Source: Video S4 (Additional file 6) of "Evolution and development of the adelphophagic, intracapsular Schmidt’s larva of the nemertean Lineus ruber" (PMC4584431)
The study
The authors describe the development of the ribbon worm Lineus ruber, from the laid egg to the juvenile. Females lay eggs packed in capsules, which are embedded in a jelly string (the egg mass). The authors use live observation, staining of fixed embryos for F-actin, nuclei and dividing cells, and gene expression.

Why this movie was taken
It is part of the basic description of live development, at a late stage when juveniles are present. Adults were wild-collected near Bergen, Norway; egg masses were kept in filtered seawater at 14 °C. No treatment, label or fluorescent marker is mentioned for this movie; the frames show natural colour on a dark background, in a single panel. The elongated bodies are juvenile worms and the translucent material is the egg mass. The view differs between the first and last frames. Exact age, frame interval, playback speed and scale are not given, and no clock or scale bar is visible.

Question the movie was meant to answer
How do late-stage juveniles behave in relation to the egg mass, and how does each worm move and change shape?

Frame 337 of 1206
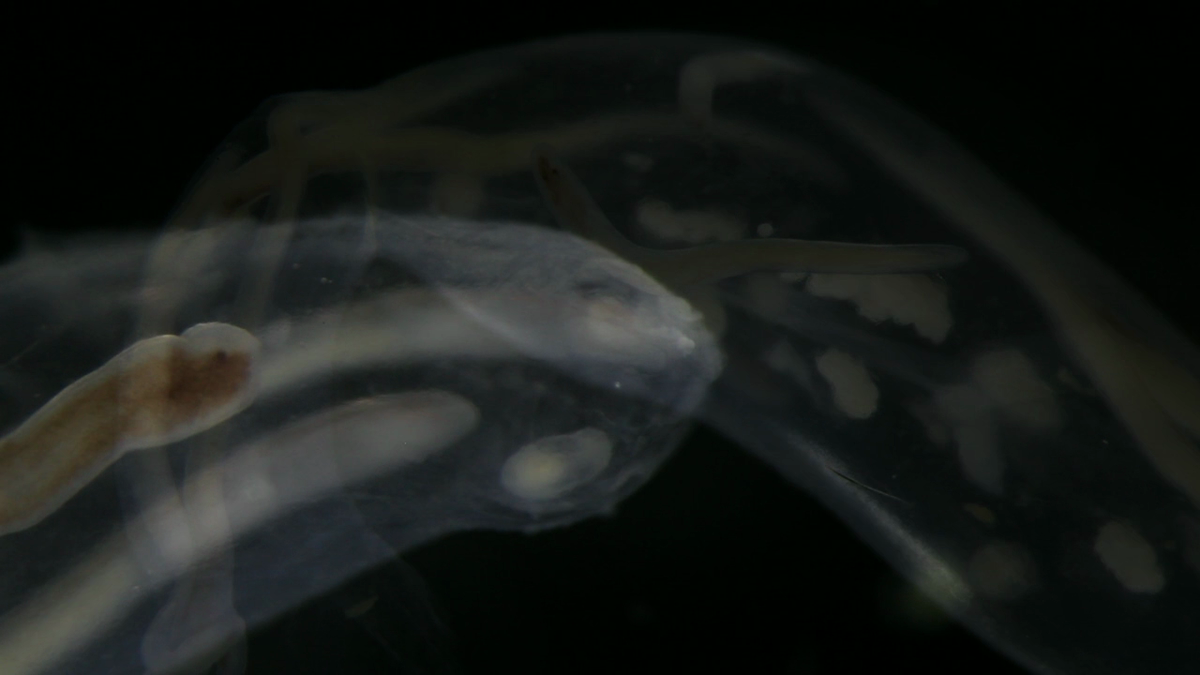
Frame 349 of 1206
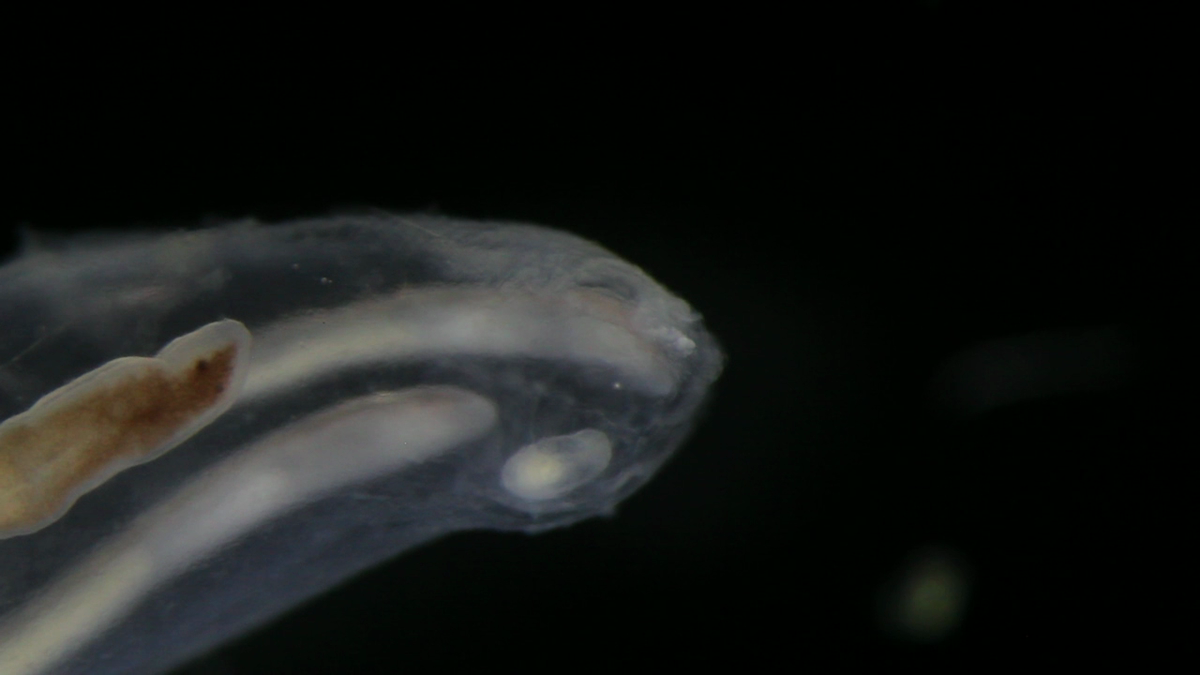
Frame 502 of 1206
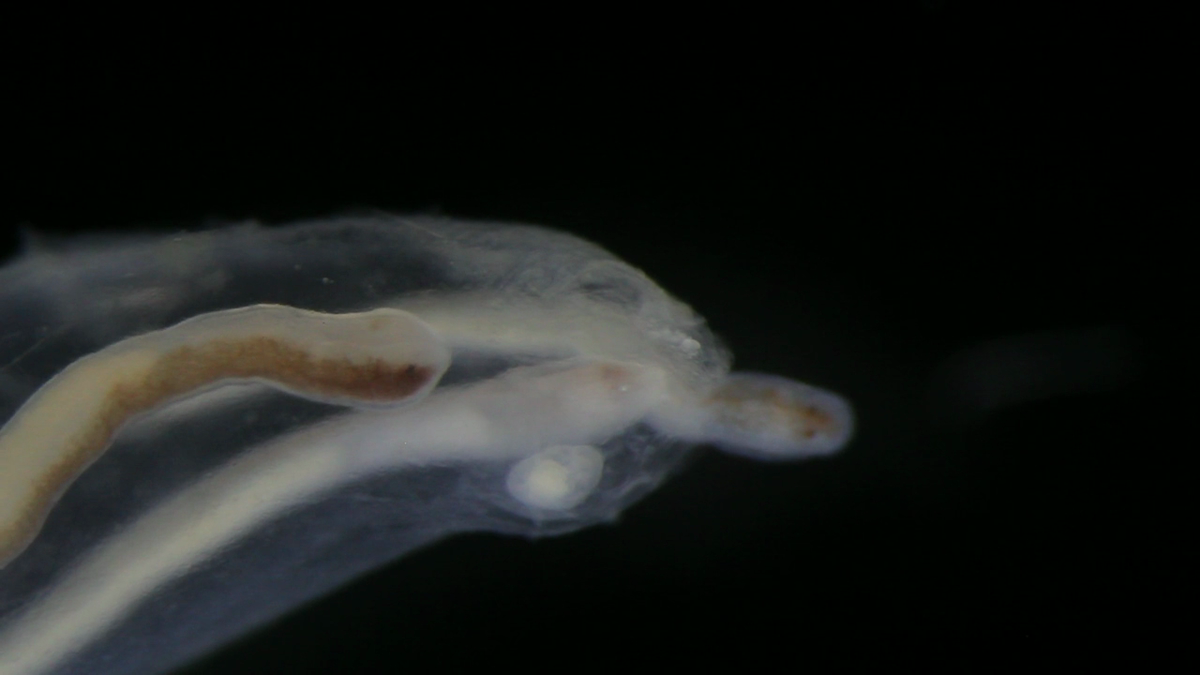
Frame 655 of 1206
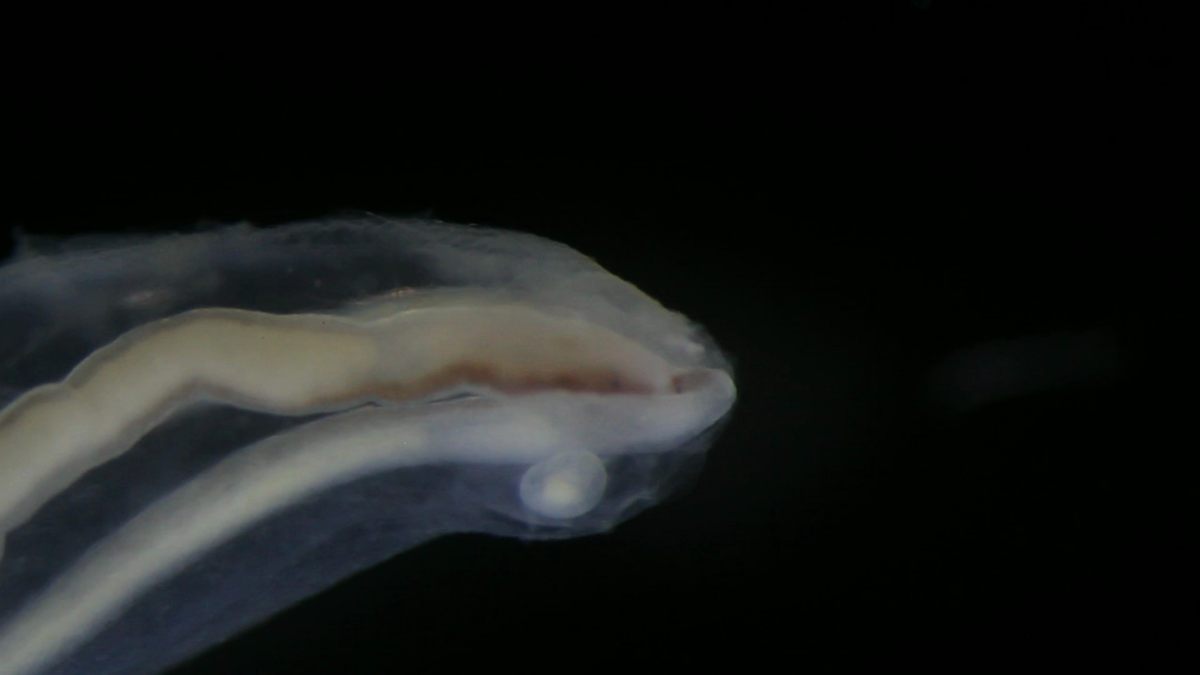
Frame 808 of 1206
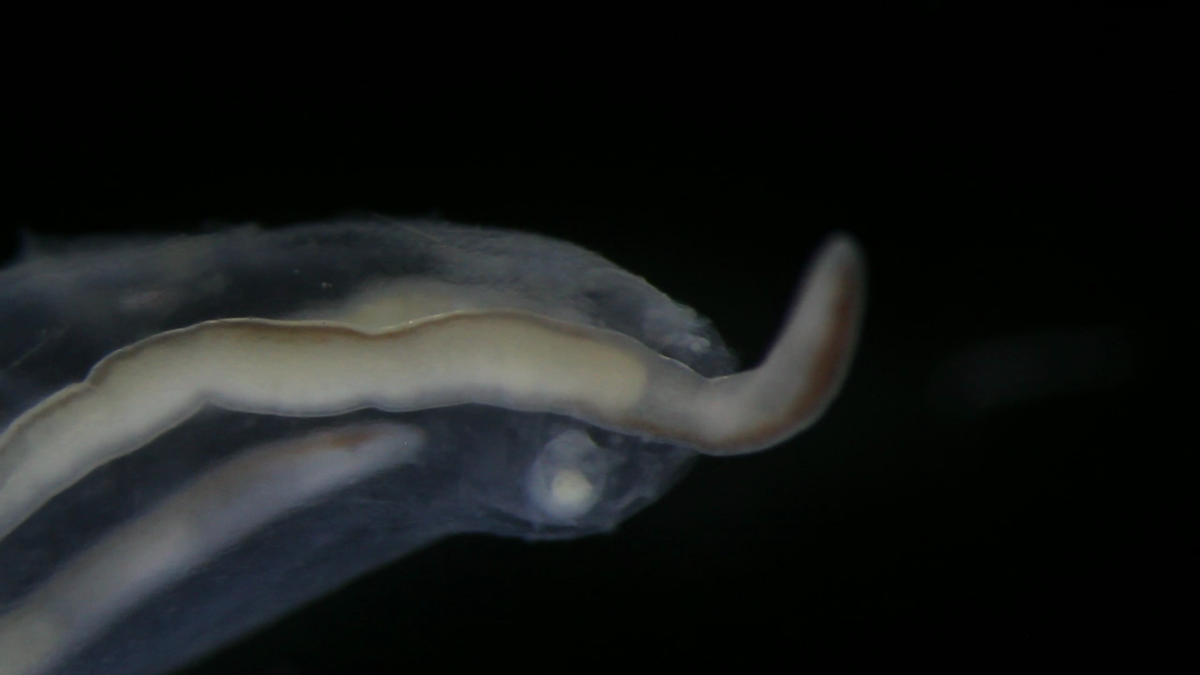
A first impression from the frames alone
A persistent lens-shaped pocket in the jelly wall next to a worm's exit point. Seen: a dark, rimmed, lens-shaped gap lies just inside the end wall from the start of the second shot. A veiled head fills this spot at about 688-791, and a dark patch remains there at 1169-1204 after the slender juvenile has passed out beside it. The notes do not mention it. Inference: it may be a preformed weak spot, an old capsule cavity or a tunnel widened by repeated pushing, giving worms a ready route out instead of fresh piercing. It could also be only a fold or refractive edge.

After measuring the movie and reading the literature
Dark hollow where young worms push egg jelly
In one ribbon-worm egg string, a dark lens-shaped patch near the end is real but fades and returns as worms press on the soft jelly; whether it is a hollow that leads out could not be tested.

First, what is missing. Whether the dark area is a hollow, and whether it leads out, needs optical sections, dye or a second string. None exists here. What follows concerns one dark area in one egg string.

Late juveniles of Lineus ruber crowd the jelly string in which they developed and leave it at its end. The first reader noticed a dark, lens-shaped pocket in the end wall and suggested a ready route out.

The dark area is real. At the start of the second shot it is about 65 by 24 px, with a dip of 17-24 grey levels against scatter of about 3. It is not constant. Measured relative to the moving jelly edge, it is almost gone in 32 of 171 frames, in two episodes: once when the wall sinks inward and once when a veiled head bulges it outward. Up to frame 650 the dip follows the edge closely (rho -0.86), and the distance from lens to edge falls from 36 to 24 px by 637. Two results limit this. The dip also falls as the material beneath brightens (rho -0.53), so a pale worm behind may partly hide the lens, and over the whole shot the link with the edge weakens to -0.61.

At 673-709 the dark line is still visible above the rising head, so the head was not simply filling the lens. When it withdraws, a larger dark wedge is left. In the third shot, after a dissolve, a passing tail uncovers a dark patch whose left edge stays put. It matches the lens to about 13 px if the bright grains are the same.

The best reading is slack space in a soft, layered wall that worms reshape, but a gap between jelly layers, closed to the interior, is a serious rival.

The ready-exit idea is not shown. The two large worms of the second shot leave about 150 px away, and the head in this spot does not emerge there. In favour, one slender worm crossed the area while leaving about 100 px further on, and the paper says the mother glides out of the string, so an interior channel is plausible.

None of the five other movies shows this stage. The source passages read describe gliding in the jelly and hatching but no exit site. Fig. S2J's inset is probably the same tip and marks no pocket; Fig. 3 shows no jelly. Searches found no other account. It is a modest finding about deforming jelly.

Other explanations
1) Fold or refractive gap between jelly layers, not joined to the interior: about 28%. For: the dark line lies above the head at 673-709, fine lines run parallel to the wall, and the source inset shows similar striae. Against: the late patch has a rounded outline and a tail crosses its projected area. Some of the fading may be a pale worm behind it.

2) Preformed weak spot, or channel left by the mother or earlier worms, used as exit: about 8%. For: 1 slender worm's body crossed this area while leaving, and the paper says the mother glides out of the string. Against: the 2 large worms of shot 2 leave about 150 px away, the head that bulges the spot does not emerge there in the shot, and no continuous path is seen.

3) Empty egg-capsule cavity: about 6%. For: a capsule remnant of similar size lies in the same tip, and the late patch has a ring-like rim. Against: the angular wedge at 799-853, and no membrane seen.

4) Pure artefact of noise, blur or lighting: under 3%. Contrast is several times scatter, and the late patch precedes the brightness step.

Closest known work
PMC4584431, the source paper (opened), is the nearest and the only paper opened. Same: juveniles glide within the jelly and escape from the string end. Left as new: a dark area in the end wall of one string that fades and returns while worms move the wall.

PMC10995723 (not opened; title and abstract opening only): tree-frog clutch mechanics affect escape from jelly. A lead only; different animal and stage.

Searches in checks gave no other account of how juvenile nemerteans leave the egg string. Older Lineus literature is not covered by this open collection.

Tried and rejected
Noise: rejected, dip 17-24 against about 3 scatter.
Unchanging scar or mark: not supported, dip under 4 in 32 of 171 frames; masking by a worm behind cannot be fully excluded for these frames.
Fading only from wall movement: not established, see rho -0.53 with brightness beneath in 349-650 and the weaker whole-shot rho of -0.61 with edge position.
Head filling the lens from 688: rejected for 673-709.
Late patch made by the brightness step: rejected, visible at 1156.
Uniqueness by blob filter: not supported, but the score is biased beside bright worms.
Young-string control in the oviposition movie: string ends overexposed or too coarse, no conclusion.

